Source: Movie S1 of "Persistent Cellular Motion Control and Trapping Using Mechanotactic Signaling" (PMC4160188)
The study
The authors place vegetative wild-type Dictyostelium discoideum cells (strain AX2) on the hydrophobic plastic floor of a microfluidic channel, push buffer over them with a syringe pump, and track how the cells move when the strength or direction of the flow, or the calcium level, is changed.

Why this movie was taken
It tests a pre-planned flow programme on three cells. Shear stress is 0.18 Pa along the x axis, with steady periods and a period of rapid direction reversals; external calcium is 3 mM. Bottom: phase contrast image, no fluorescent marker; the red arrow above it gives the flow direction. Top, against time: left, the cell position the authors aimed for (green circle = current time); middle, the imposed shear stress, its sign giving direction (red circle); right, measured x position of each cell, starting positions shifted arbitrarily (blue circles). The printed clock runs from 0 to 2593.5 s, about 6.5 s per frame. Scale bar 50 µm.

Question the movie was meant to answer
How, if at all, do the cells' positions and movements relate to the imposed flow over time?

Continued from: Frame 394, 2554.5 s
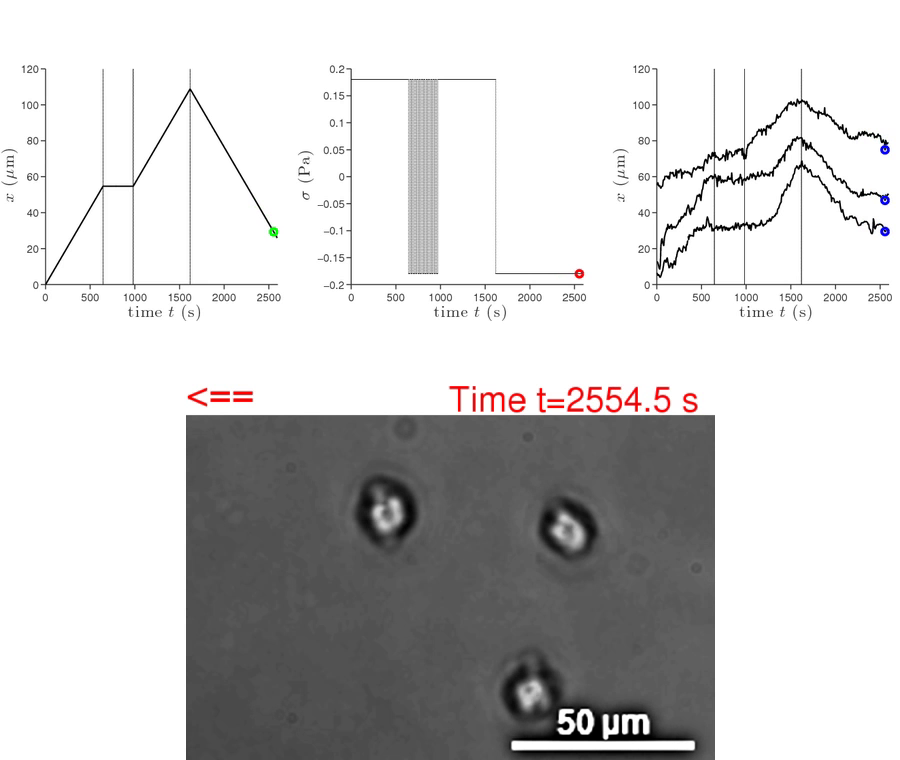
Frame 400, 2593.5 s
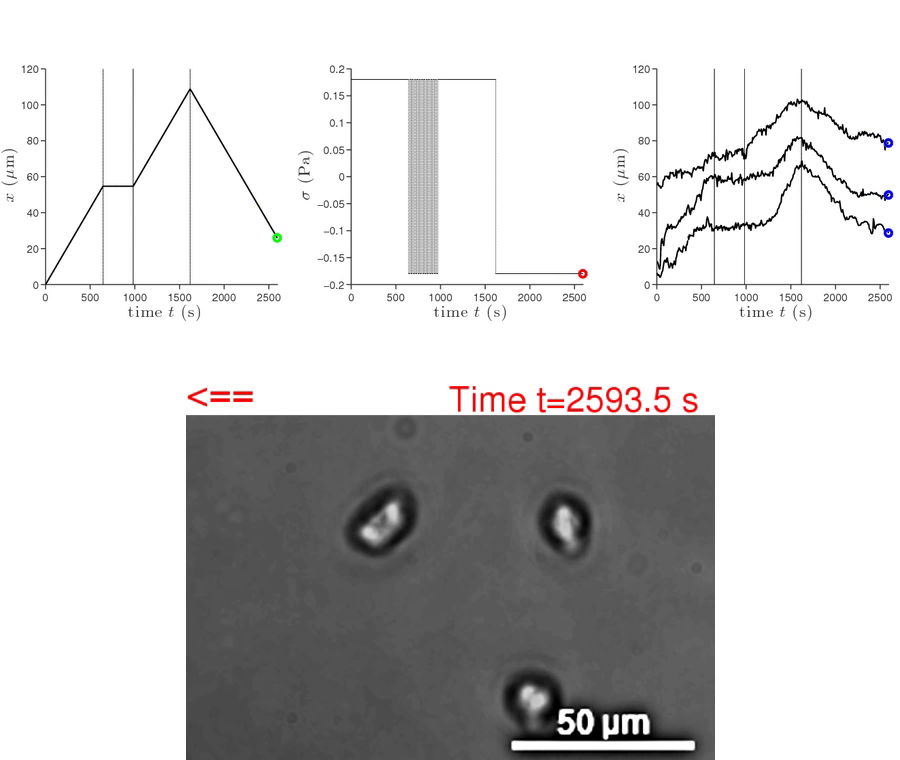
The amoebae end the programme still remodelling but scarcely travelling, each on its own cycle. The left cell rounds up by 2567.5 s, then steadily stretches obliquely, its leading end pointing partly downstream, yet its centre gains only about 1 µm along the flow. The upper cell briefly tapers upstream at 2574 s, rounds up, then lengthens across the flow. The lower cell withdraws a faint side protrusion, lies along the flow, and rounds up again. Actin-driven extension and cortical contraction are probably continuing without a lasting front.

The traces put the upper and lower cells 3 to 4 µm back upstream, but their bodies barely move, so the apparent slip is a one-frame tracking error at 2554.5 s. The upper cell still holds the 3 to 4 µm it gained after 2502.5 s, so that late downstream step was real and some sensitivity to flow probably remains.

Across the movie, steady flow sets net direction and rapid reversals suspend it. The final return, about 23 to 40 µm against a planned 83 µm, shows that direction is controlled better than distance.

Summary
A *Dictyostelium* amoeba crawls by repeatedly extending a front, gripping the substrate and withdrawing its rear; elsewhere this is known to depend on actin, adhesion proteins and myosin II. Shear probably biases which protrusions persist. The three cells began rounded at 0 s, then moved downstream in independent bursts, gaining about 18 to 47 µm by 637 s. One early burst looks passive: at 39 to 52 s the lower cell swung downstream about one fixed end. During rapid reversals, from 650 to 975 s, they kept changing shape but made little net progress along the flow. When forward flow resumed, the upper cell restarted first and the left cell was still slow near 1300 s. All three advanced together by 1410 to 1580 s. After the sustained reversal just after 1618 s, each had turned back by 1690 s. Travel faded after about 2180 s, although the cells kept remodelling to 2593.5 s. Unequal timing and opposite sideways drifts favour active crawling over dragging for most of the travel, with each cell's protrusion and adhesion cycle probably setting its pace.

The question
Steady flow sets the cells' net direction, but not their exact pace or path. Net travel follows forward flow up to 637 s and again by 1378 s, stops during rapid reversals (721.5 s), and turns in all three cells after 1618 s (1690 and 1904.5 s). By 2593.5 s the return is about 23 to 40 µm against a planned 83 µm. The movie answers this clearly for direction and only partly for distance and mechanism. Drag would also reverse with the flow, and it probably caused the lower cell's early swing, so active steering rests on the shape changes, sideways steps and unequal delays. There are only three cells, no flow-free control, and calcium is not varied.

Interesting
1. The cells turned within about 70 s after sustained forward flow, but two took about 300 s to restart after rapid reversals. Sustained flow may leave the motility machinery primed, or fast reversals may desensitise it. Confidence is low: the single cells in the paper's two companion movies began turning within about 100 s of the last rapid reversal. Vary the reversal period and prior flow time in many cells, imaging reporters of actin and Ras activity.

2. Downstream travel faded about 550 s into the final flow. The companion cells also stalled late, one about 650 s into its reversed flow and one in its last flow period, after following the previous one for about 950 s. Time in the chamber may therefore matter as much as adaptation to one flow; random stalls or changing adhesion could also explain it. Test with longer steady flow, stepped shear started at different times, and calcium imaging.

3. The lower cell's long, blunt downstream protrusion (1904.5 s) sprang out about 7 µm within 6.5 s and was gone by 1917.5 s, leaving the body only about 3 µm ahead. This abrupt growth favours a bleb over a poorly gripping pseudopod, with moderate confidence. Image cortical actin with LimE and contact with interference reflection or TIRF at several frames per second, and compare myosin II-null cells.

